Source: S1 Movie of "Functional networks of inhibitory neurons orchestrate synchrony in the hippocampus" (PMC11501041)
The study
The authors image calcium in pyramidal cells and interneurons of hippocampal CA1 in head-fixed adult mice, free to run or rest on a treadmill in the dark, and use holographic light to stimulate single interneurons.

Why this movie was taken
It is a representative stimulation experiment in a GAD67-Cre mouse. GCaMP6m (grey, brighter when calcium rises) is in both cell types; the soma-targeted opsin ST-ChroME is only in GAD67-expressing interneurons. Top: two-photon field, 280 × 280 µm, recorded at 8.4 Hz. Bottom: raster of calcium fluorescence of the imaged neurons over time; a vertical bright stripe means many cells active together (a synchronous calcium event). Printed labels give the period ("Baseline", "Stimulation"); the caption also mentions a poststimulation period. A white rectangle marks the targeted cell at the stimulation frame. In the protocol, trains of 5 light pulses are given every 30 s. No clock is printed; playback speed and whether the file is an excerpt are unclear.

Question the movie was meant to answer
Does stimulating one interneuron change activity across the imaged network, compared with baseline, and if so how?

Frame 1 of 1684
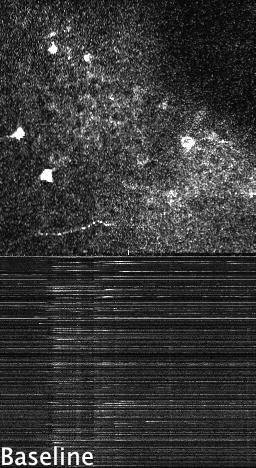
The network is running on its own, with most CA1 neurons quiet and a few holding high calcium. Excitatory pyramidal cells, packed in a thin layer, drive and are restrained by sparser GABAergic interneurons, whose branching axons can each reach many partners. From other work, interneurons inhibit pyramidal cells and also one another, and some CA1 interneurons mainly target other interneurons [PMC6261953], so driving one could silence its targets or release others from inhibition. GCaMP6m reports calcium entry that follows spiking in both classes, but is too slow to resolve single spikes in a burst. ST-ChroME will let light fire one GAD67 interneuron, testing whether a single cell can shift the network's timing.

No cell is marked as a target yet, and the label reads baseline. A handful of somata stand out against dim neighbours; one has a darker centre, as expected when GCaMP stays out of the nucleus. Brightness alone cannot separate recent firing from strong expression, nor identify the class. A thin, beaded process is also lit, probably an interneuron's axon or dendrite.

The raster shows that this network can become active together without stimulation: up to nearly half of the rows brighten in a broad band about 75 columns wide, some outlasting it, while others stay steadily bright. If each column is one imaging frame, that is roughly 9 s, far longer than a brief synchronous event, so it is probably a sustained state such as a bout of running or arousal, though movement could add to it. If the small tick marks the present, the band has just passed.

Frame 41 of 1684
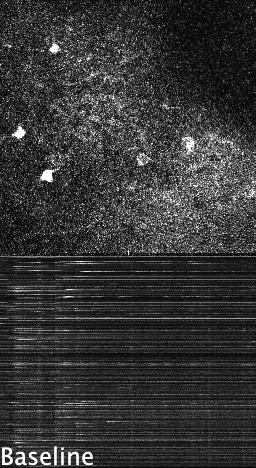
The network is settling after its synchronous event, and its cells now act singly rather than together. The raster slides past the fixed tick, carrying the broad band further into the past; this supports the tick as the present, and no new stripe crosses it.

One soma with a dark nucleus brightens, fades to near background, brightens again and is dimming at the end. Its neighbour does not follow the same course, so this is probably two separate bursts in one cell, with calcium pumped out and buffered between them. The beaded process and a small soma lose signal gradually and do not recover, as if their firing had dropped, though a slight focus shift could also remove a thin process. Three somata stay bright throughout, which argues against a large shift; they may fire tonically, as many interneurons do, or simply express more GCaMP6m.

With no stimulation yet, this shows how much single cells fluctuate spontaneously.

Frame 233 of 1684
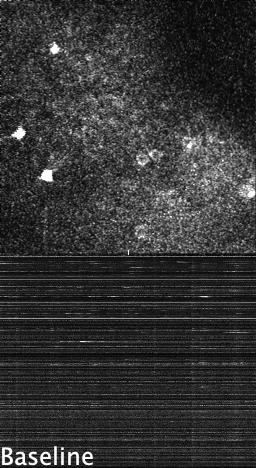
The network stays largely desynchronised apart from two faint synchronous moments, then a few neurons become active together at the end without recruiting the rest. One soma with a dark nucleus flickers through the interval and then brightens alongside its immediate neighbour, a soma at the field's edge and another ring-shaped cell. They may share excitatory input or be released together from inhibition, but one such moment could also be chance. In the raster, a narrow faint stripe crosses the tick almost at once and another somewhat before midway, each raising about one row in six; the rest is isolated streaks. Sparse synchrony therefore recurs soon after the broad event.

A beaded process lights along a long stretch midway and then fades, and a small soma brightens at about the same time, so my earlier reading of a lasting loss was too strong. Calcium entry during firing could explain this, as could slight tissue movement through the focal plane.

Three somata remain intense and show no dark centre, so they may be tonically active or overloaded with indicator; display saturation could hide both their nuclei and their fluctuations.

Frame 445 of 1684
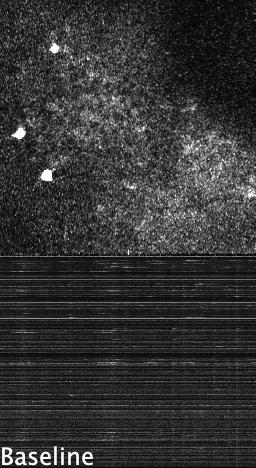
The network is still spontaneous and mostly desynchronised, with one brief synchronous event and two slower group events but no broad stripe. The group that was lit together fades, then one of its members, a soma with a dark nucleus, flares strongly without its neighbour. It is soon back to background and returns only faintly later, which fits a burst followed by calcium clearance. The brightest raster streak crosses the tick during this flare, and that row follows this cell closely, so the tick marks the present. The pair's earlier co-activity now looks less like fixed coupling.

A narrow stripe at about frame 296 raises roughly a fifth of the rows. Several rows then brighten together twice more slowly, once mid-interval and again shortly before the end. These cells may share input, or belong to a small assembly that recurs with the animal's state. Slight tissue movement precedes or accompanies both slow groups, so some of the cells and short processes that appear then may have been brought into view.

By the end, a small soma and one at the field's edge are lit, and the three intense somata are unchanged. Partial synchrony thus arises without light, so any stimulation effect must exceed it.

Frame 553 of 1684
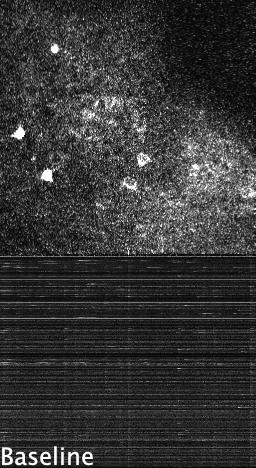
The network now produces small, brief groupings whose membership changes, still without stimulation. One ring-shaped cell flares alone and fades. Then several somata light together, including an adjacent pair in the dense cell region; they fade, and a different set lights at the end. One soma with a dark nucleus takes part both times, first with the adjacent pair, then with its immediate neighbour and a cluster further away. A faint vertical stripe crosses the tick at this last moment, so the event is real but weak or sparsely recruited.

Such shifting groups probably reflect shared excitatory drive reaching different cells as inhibition varies; in other work, similar CA1 events at rest often accompany sharp-wave ripples. The dip between the two groups coincides with a disturbed image edge, so tissue movement may exaggerate it.

The shared member first appears as only an arc, so the "small soma" I noted last time was probably this cell's rim. The three intense somata again do not change with either group.

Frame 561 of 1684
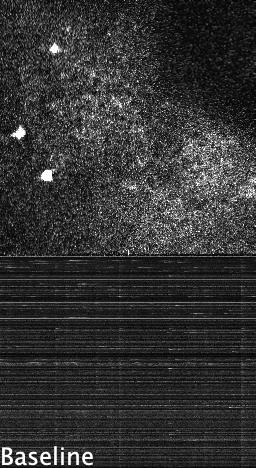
The small group event is ending, and its members lose calcium at different rates. Of the two neighbouring ring-shaped somata, one drops sharply at first and then fades into the background. The other holds its signal briefly, then dims in steps to a faint remnant. The cluster in the dense cell region also fades, while the soma at the field's edge stays lit. The cells were therefore active together but did not switch off together: the slower ones probably fired longer bursts, or buffer and pump out calcium more slowly.

A loss spread over successive frames fits GCaMP6m decay after spiking stops. The steep first drop could include slight tissue movement, although the three intense somata stay in place and unchanged.

In the raster, the faint stripe moves past the tick and no new one follows, so this weak synchrony neither spread nor restarted at once. Recovery here needs no stimulation.

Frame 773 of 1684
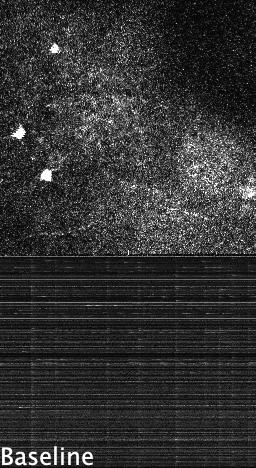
The network is mostly active one cell at a time, with different neurons taking turns. A ring-shaped soma in the dense cell region brightens first, while a cell outside it keeps a small remnant of signal. Both fade, then a soma at the margin of the dense region flares sharply and is soon lost, and later another, deeper in that region, lights and dims. These brief single-cell transients fit short bursts under effective inhibition, probably from pyramidal cells. By contrast, the soma at the field's edge stays bright, so its firing is probably sustained.

About midway, soon after the sharp flare, a raster stripe raises about a third of the rows for some three frames, the clearest brief synchronous event so far; weaker ones come before and after it. Synchrony of this size therefore arises without stimulation. Near the end, a beaded process lights along a long stretch and then fades as another thin segment appears. One raster row is strongly active around then, but I cannot assign it to the process, and a small focus shift could swap which segments are visible. The three intense somata again do not change.

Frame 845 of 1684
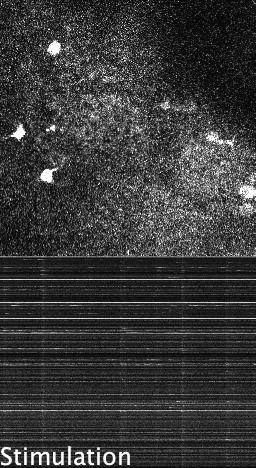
The recording moves from baseline to stimulation, but no target rectangle is visible yet, so nothing here can be credited to a driven interneuron. In the last baseline stretch, cells mostly act singly: one soma in the dense region brightens and is lost, a ring-shaped soma flares and fades, and a beaded process lights along a long stretch, probably an interneuron neurite filling with calcium during firing. A brief faint stripe at about frame 820 raises one row in six.

At the label change, the raster's activity pattern is replaced, and a group event approaching the tick never reaches it, so this is probably a separate recording. The same cells are followed: the steadily bright rows keep their order and the pyramidal cell mosaic matches closely. Yet a few cells are much brighter, including one intense soma, a small soma at the margin of the cell layer that was barely visible before, and short bright segments beside the dense region, while the pyramidal field changes by only about 4%. This selective gain could mean higher resting calcium in cells that are probably interneurons, or a slight focus change favouring them. A pair at the field's edge is also lit. A faint stripe has just passed the tick, so weak synchrony probably continues, with no visible link to light.

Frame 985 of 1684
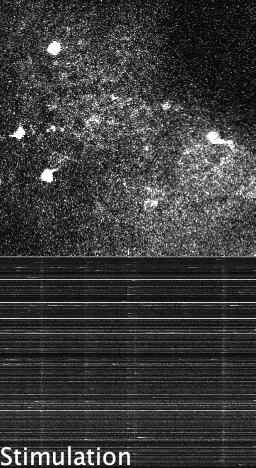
Light is aimed at one interneuron for the first time, and a strong synchronous event follows within about 15 frames. The rectangle appears at frames 883–886, around the small soma with a short process at the margin of the cell layer. That cell is already lit, but its calcium climbs by about a fifth over the next dozen frames and stays up, so the light probably made it fire. A few cells light during the mark. A soma in the dense region then brightens, and at frame 898 a stripe raises nearly half of the raster rows as several ring-shaped somata light in that region. The order, target first and network later, would allow disinhibition: the driven cell quietens other interneurons and lets pyramidal cells fire. But the lag, nearly 2 s if each column is one imaging frame, is long for a direct synaptic effect, and one trial cannot exclude chance.

Two more stripes cross the tick well after the mark. The one near frame 943 is weak and slow; the last, at the end, comes with a ring-shaped soma, several small somata and a brightening of the soma with a neurite beside the dense region. That cell's persistence suggests an interneuron, perhaps tonically active and joining this event.

At the field's edge, one soma of the pair peaks early, fades, partly recovers and dims again. This fits separate bursts with calcium clearance between them, so activity now explains this pair better than focus alone. The three intense somata hold their places.

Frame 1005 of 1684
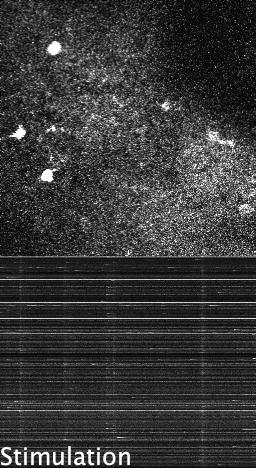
The network is coming down from its synchronous event, which probably recruited different cells in two close volleys. The ring-shaped soma that marked the first volley fades, then a second set lights: a soma in the dense region beside the neurite-bearing cell, one at the field's edge and others across the field. The raster stripe leaving the tick shows two narrow bands, matching this sequence. Such turnover could arise if inhibition recruited by the first cells briefly held back some neurons while others escaped, though this is a guess.

The soma with a neurite dims steadily while keeping its place and shape. That fits calcium clearance after firing and makes tissue shift a weaker explanation for its earlier brightening.

Two ring-shaped somata then appear briefly, and an edge soma lights at the end, without a new stripe; transients this short could be exaggerated by small focus changes. The three intense somata are unchanged. No target rectangle is visible, so nothing links this event to light.

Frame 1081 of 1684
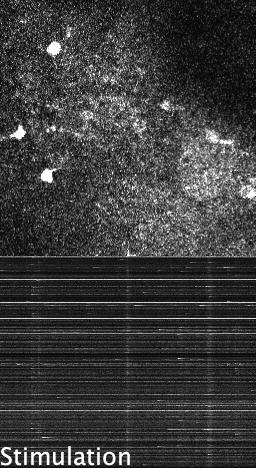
The network stays mostly desynchronised after the last volley, then forms a strong group event at the very end. No raster stripe crosses the tick until the final moment, when one raising nearly half of the rows arrives together with a ring-shaped soma, a neighbouring soma and diffuse signal across the field. Their near-coincidence probably reflects shared excitatory drive; the diffuse part may be calcium in fine processes or out-of-focus cells, since few single cells stand out although many rows rise.

Before that, two neighbouring somata at the field's edge take over from one another. The one lit at the start fades, while the other brightens gradually, flares to its peak and is already dimming as the stripe arrives. This cell probably fired a stronger burst on top of earlier activity. Its peak precedes the group event, so the stripe did not trigger it; whether it helped start the event is open.

The neurite-bearing soma stays lit with modest fluctuations, which still fits tonic firing. No target rectangle is visible, and almost 200 frames separate this event from the marked stimulation, so a strong stripe can arise in this period without a light pulse close before it.

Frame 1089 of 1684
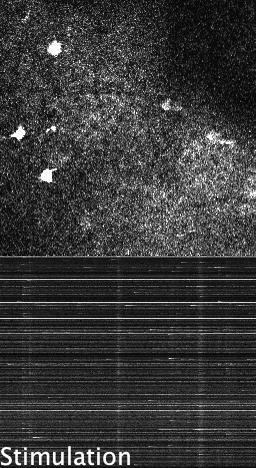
The network is falling out of its strong synchronous event, with no sign that it spreads or restarts. The ring-shaped soma and its neighbour are lost almost at once and the diffuse signal thins, while the raster stripe moves past the tick with no new one following. Such short-lived calcium fits one or a few spikes per cell, probably cut short by inhibition that the event itself recruited. That inhibition cannot be seen here, but in awake CA1 it outweighs excitation during sharp-wave ripples [PMC5263253]. The abrupt loss is faster than the fading of the stronger cells, so a small focus change may exaggerate it.

The soma at the field's edge, already past its peak, keeps dimming in steps and leaves a remnant at the border. This continues calcium clearance after its larger burst.

The neurite-bearing soma dips briefly and recovers, ending little changed, so the event left no lasting effect on it. The three intense somata hold steady. No target rectangle appears, so this decay resembles the spontaneous recovery seen in baseline and does not bear on stimulation.

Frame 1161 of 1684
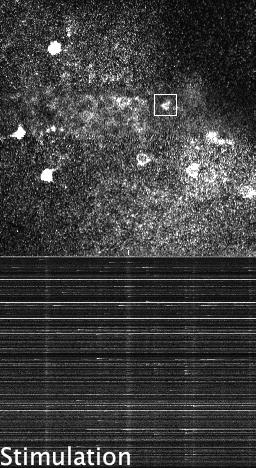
The network fires together as light is aimed at the same interneuron for a second time, but the event seems to start just before the mark. The stripe begins to build a frame or two before the rectangle is first visible, and in the last unmarked frame I can see, the neurite-bearing soma and some other cells are already brightening. Two ring-shaped somata, one in the dense region, then light abruptly, the edge soma brightens again and diffuse signal rises across the middle of the field. Unless light began before the mark was drawn, it did not start this event.

The target is lit before the mark and has not clearly brightened when the rectangle first appears, so its own response cannot yet be judged. The neurite-bearing soma, a separate cell, peaks with the event, so it joins this synchrony.

The stretch before was not quiet. A soma in the dense region lights alone, two ring-shaped somata flare together elsewhere, a weak stripe crosses at about frame 1134, and another soma in the dense region flares with the edge soma, which brightens twice before the event. A hazy patch beside the target, probably an out-of-focus cell, also flares twice, the second time before the mark. Several cells were thus becoming active before light arrived, which makes a coincidental spontaneous event plausible.

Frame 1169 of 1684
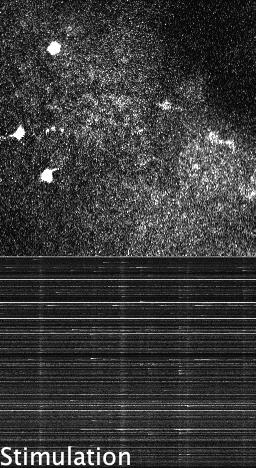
The targeted interneuron gains calcium while the rest of the network comes out of its synchronous event, so the two follow different courses. The target's raster row steps up by about a tenth as the stripe reaches its height and then holds, which fits firing driven by the light; in the image it looks more compact, then shows short processes as the mark disappears. It was already lit and the step is small, so tonic activity or strong expression still makes up most of its brightness.

The ring-shaped soma outside the dense region is nearly lost while the rectangle is still up. The one inside shrinks to a small remnant, the edge soma dims in steps, and the diffuse band across the middle of the field thins. The raster stripe moves past the tick with no other following, so this synchrony was brief and did not restart at once. Because the stripe was building before the target's calcium rose, the target probably did not trigger it on this trial, though it could have shaped its end.

The recruited cells probably fired only a few spikes before inhibition returned, though the quickest loss may include slight movement. The neurite-bearing soma falls from its peak while its neurite persists, so it took part briefly. The hazy patch beside the target fades more slowly than the ring-shaped cells. The three intense somata are unchanged.

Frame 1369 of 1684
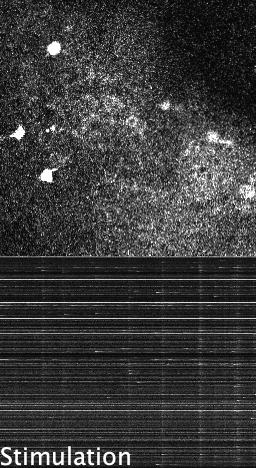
The network returns to cells firing in turn after the targeted event, then synchronises again about 65 frames after the mark without new light. Two raster bands cross the tick: the first, near frame 1219, comes with two ring-shaped somata in mid-field; the second, about 8 frames later, raises about four rows in ten and involves other cells. Different cells in quick succession fit separate assemblies or inhibition recruited by the first group. Weaker stripes follow near frame 1283 and at the very end.

The soma at the field's edge lights abruptly about ten frames before the first band, dips across the second and peaks again afterwards, so it was active before this synchrony and was not started by it. It then loses calcium and recovers more than once, probably in separate bursts. Later, a soma at the margin of the dense region flares and fades, and a ring-shaped soma outside the region brightens as the last faint stripe reaches the tick.

The targeted interneuron stays lit long after its mark vanished, near its raised level, which points to lasting tonic activity or strong expression on top of any brief light response. It does not step up with the two bands. The hazy patch beside it flares again just before the first band. The neurite-bearing soma also persists. No new target rectangle appears.

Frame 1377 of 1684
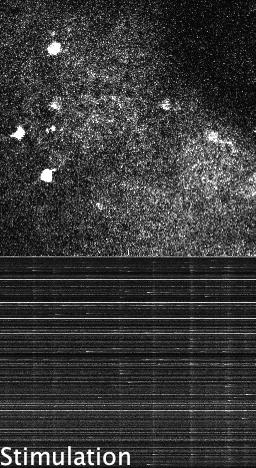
The network is leaving its weak synchronous event and returning to cells firing in turn. The ring-shaped soma outside the dense region loses its outline early and the soma at the field's edge dims in steps, while the faint raster stripe moves past the tick and no new stripe reaches it. Another ring-shaped soma, near the far side of the dense region, then lights alone and shrinks to a small remnant, and a different small soma among the three intense cells is lit at the end.

These late cells probably fired short bursts as excitatory drive shifted and inhibition from the event waned, though that inhibition cannot be seen. The ring's quick loss is fast for GCaMP6m decay, so slight tissue movement may contribute.

The apparent former target and the neurite-bearing soma stay lit throughout, with only small fluctuations, so neither follows the event's decline. With no target rectangle visible, this turnover resembles baseline and cannot be credited to light.

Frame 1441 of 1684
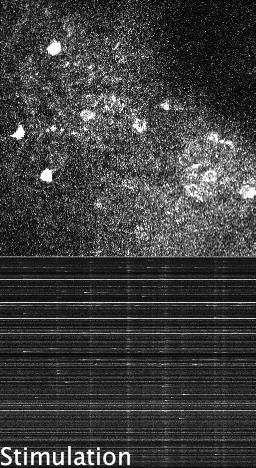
The network passes from cell-by-cell firing into two strong synchronous events, the second the largest so far. First, the soma at the field's edge brightens strongly, followed by a ring-shaped soma in the dense region. At about frame 1403 a stripe raises some four rows in ten as several ring-shaped somata light in that region; these are soon lost, while the edge soma stays lit with a dark nucleus showing, so it probably keeps firing or fired a longer burst. At the end, several ring-shaped somata appear at once, two in mid-field and a cluster in the dense region, as a stripe raising well over half of the rows reaches the tick.

These are probably pyramidal cells receiving shared excitatory drive, perhaps during a dip in inhibition. The edge soma was active about ten frames before the first event and stayed active into the second, so neither stripe started its activity; whether it helped trigger them is open. The three intense somata and the neurite-bearing soma hold their places, which argues against a large tissue shift. The targeted interneuron stays lit without a clear rise and no rectangle is visible, more than 200 frames after the last mark. The strongest synchrony so far thus arises without light close before it.

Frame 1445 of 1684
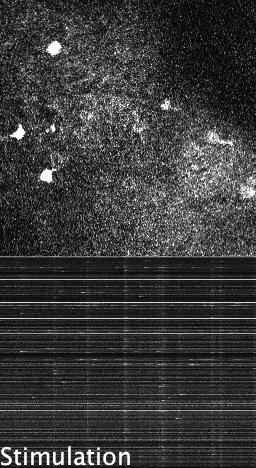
The network is coming out of this synchronous event within a few frames, and nothing restarts it: the raster stripe moves just past the tick and no new one reaches it. The ring-shaped somata in the dense region lose their outlines almost at once. One mid-field ring holds a partial rim slightly longer before fading to a trace, and the soma at the field's edge dims but stays lit, as expected after its longer firing. The recruited cells probably fired only a few spikes each before inhibition returned.

The cluster's loss looks too fast for GCaMP6m decay alone. Meanwhile the neurite-bearing soma shows a more continuous neurite, and other persistent cells show short processes. A small focus shift would explain both, so the steady positions I cited earlier exclude a large sideways shift but not this one, and the event itself may be somewhat exaggerated. No target rectangle is visible, so neither the event nor its end can be tied to light.

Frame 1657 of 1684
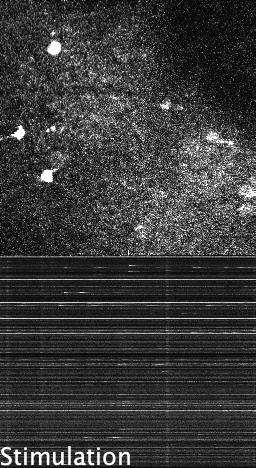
The same interneuron is marked a third time, at frames 1456–1459, and the network synchronises strongly about 22 frames after the mark appears. The target's calcium rises by about a seventh from around the mark and stays raised, as after the earlier marks, so the light probably drives it each time. A ring-shaped soma lights during the mark, weak groups follow, and at frame 1478 a stripe raises over four rows in ten. Just before it, a soma in the dense region lights beside the neurite-bearing cell, while the edge soma is near its dimmest. This lag of over 2 s, if each column is one imaging frame, fits a slow change in excitability better than a direct synaptic effect; chance is also possible, because another strong event ended shortly before the mark.

The edge soma brightens strongly only well after that stripe. Its activity thus need not accompany every event, which weakens the idea that it triggers them. It is still bright when a pair of stripes crosses at about frames 1528 and 1536, the first with somata in the dense region, and fades through the second.

The network then goes back to neurons firing in turn. An upper neighbour at the edge dominates, a soma with a dark nucleus deep in the dense region flares twice, the first edge soma returns, and finally it dims as a third lights below it. Other cells hold position, so separate bursts explain this better than movement, and some recoveries I assigned to one edge soma may have been its neighbour's. The neurite-bearing soma stays lit.

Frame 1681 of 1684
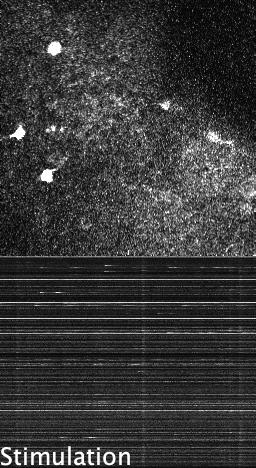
The network ends this interval desynchronised, with only a few cells active and no group event. The next raster stripe is still approaching the tick, so another synchronous event lies ahead in the recording but has not yet happened here. At the field's edge, the first soma fades, partly recovers and then dims with its nucleus showing dark, while its lower neighbour drops to a weak remnant. They are probably clearing calcium after separate bursts, with a smaller one in between. The small ring-shaped soma is lost early and returns only faintly. Late on, a soma beside the neurite-bearing cell flares and is gone within a few frames, too brief to exclude a focus shift.

The neurite-bearing soma, the targeted interneuron and the three intense somata persist, and no target rectangle is visible. The label still reads stimulation. The target's calcium rose after each of the three marks, and a strong synchronous event came near or after each, at a different delay every time and once apparently starting before the mark. Strong events also arose far from any mark. This movie is therefore compatible with one interneuron influencing network synchrony, but comparing many trials with baseline is needed to show cause.

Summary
CA1 pyramidal cells share excitatory drive while GABAergic interneurons restrain them and, as known from other work, each other [PMC6261953]. The cells can therefore fire in turn or together, depending on how drive and inhibition balance. In baseline, a broad band of activity lasting about 75 raster columns had just passed at frame 1, probably a sustained state. Activity then became mostly single-cell, with small groups of changing membership and brief stripes, the clearest near frame 675 raising about a third of the rows. By frame 845 the label read stimulation and the activity pattern had been replaced, probably by a separate recording of the same cells. The same interneuron was marked three times, at frames 883, about 1161 and 1456, roughly 280–295 frames apart. Strong stripes came at frames 898, 1162 and 1478, but also far from marks, as at 1080, 1227, 1403 and 1441. Events ended within a few frames, probably after a few spikes per cell. The network was desynchronised at frame 1681, with another stripe approaching. Frames are given because playback speed is unknown; if each is one imaging frame, the marks are 33–35 s apart, near the stated 30 s. No poststimulation label appeared.

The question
The movie answers this only partly. The target responds: its calcium rises by about a tenth to a fifth around each mark, more consistently than any other row, so the light probably drives it. The network's response is less clear. After marks one and three a stripe raising over four rows in ten follows by about 15 and 22 frames, an order that would fit disinhibition but a lag long for a direct effect. At mark two the stripe seems to begin just before the rectangle is visible, so it was probably spontaneous. Three strong events from five frames before to 25 frames after the three marks would arise by chance about 3 times in 100, in a window chosen after looking. Stripes raising at least 30% of rows are commoner in the stimulation recording than in the quiet baseline (nine against one over about 840 frames each), yet most are not near a mark, and the animal's state may differ. This suggests more synchrony during stimulation without showing that single pulses trigger it. Many stimulus-aligned trials, with running, baseline and sham targets, are needed.

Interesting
First, the target, the neurite-bearing soma and one intense soma are 1.5 to 2 times brighter in the stimulation recording, while the pyramidal field changes by about 4%. Repeated stimulation may have raised their calcium, or the focus may have shifted slightly in their favour; imaging light can also excite some opsins in other preparations [PMC12831606]. The difference is clear, its cause a guess. Unsaturated imaging, a structural label and opsin-negative controls would separate these.

Second, the soma at the field's edge often fired before or outlasted group events, as at frames 1227, 1403 and 1441, yet was near its dimmest at the stripe of frame 1478. It may be influential or simply very active. Stimulating or silencing it alone and measuring event rate would test this.

Third, successive events recruited different cells, sometimes in two narrow volleys (frames 984 and 991, 1219 and 1227). Early cells may recruit inhibition that delays others, as inhibition outweighs excitation in CA1 ripples [PMC5263253], or separate assemblies may be active. The turnover is fairly clear, its mechanism a guess. Faster voltage imaging, with interneurons identified and silenced, could distinguish these.

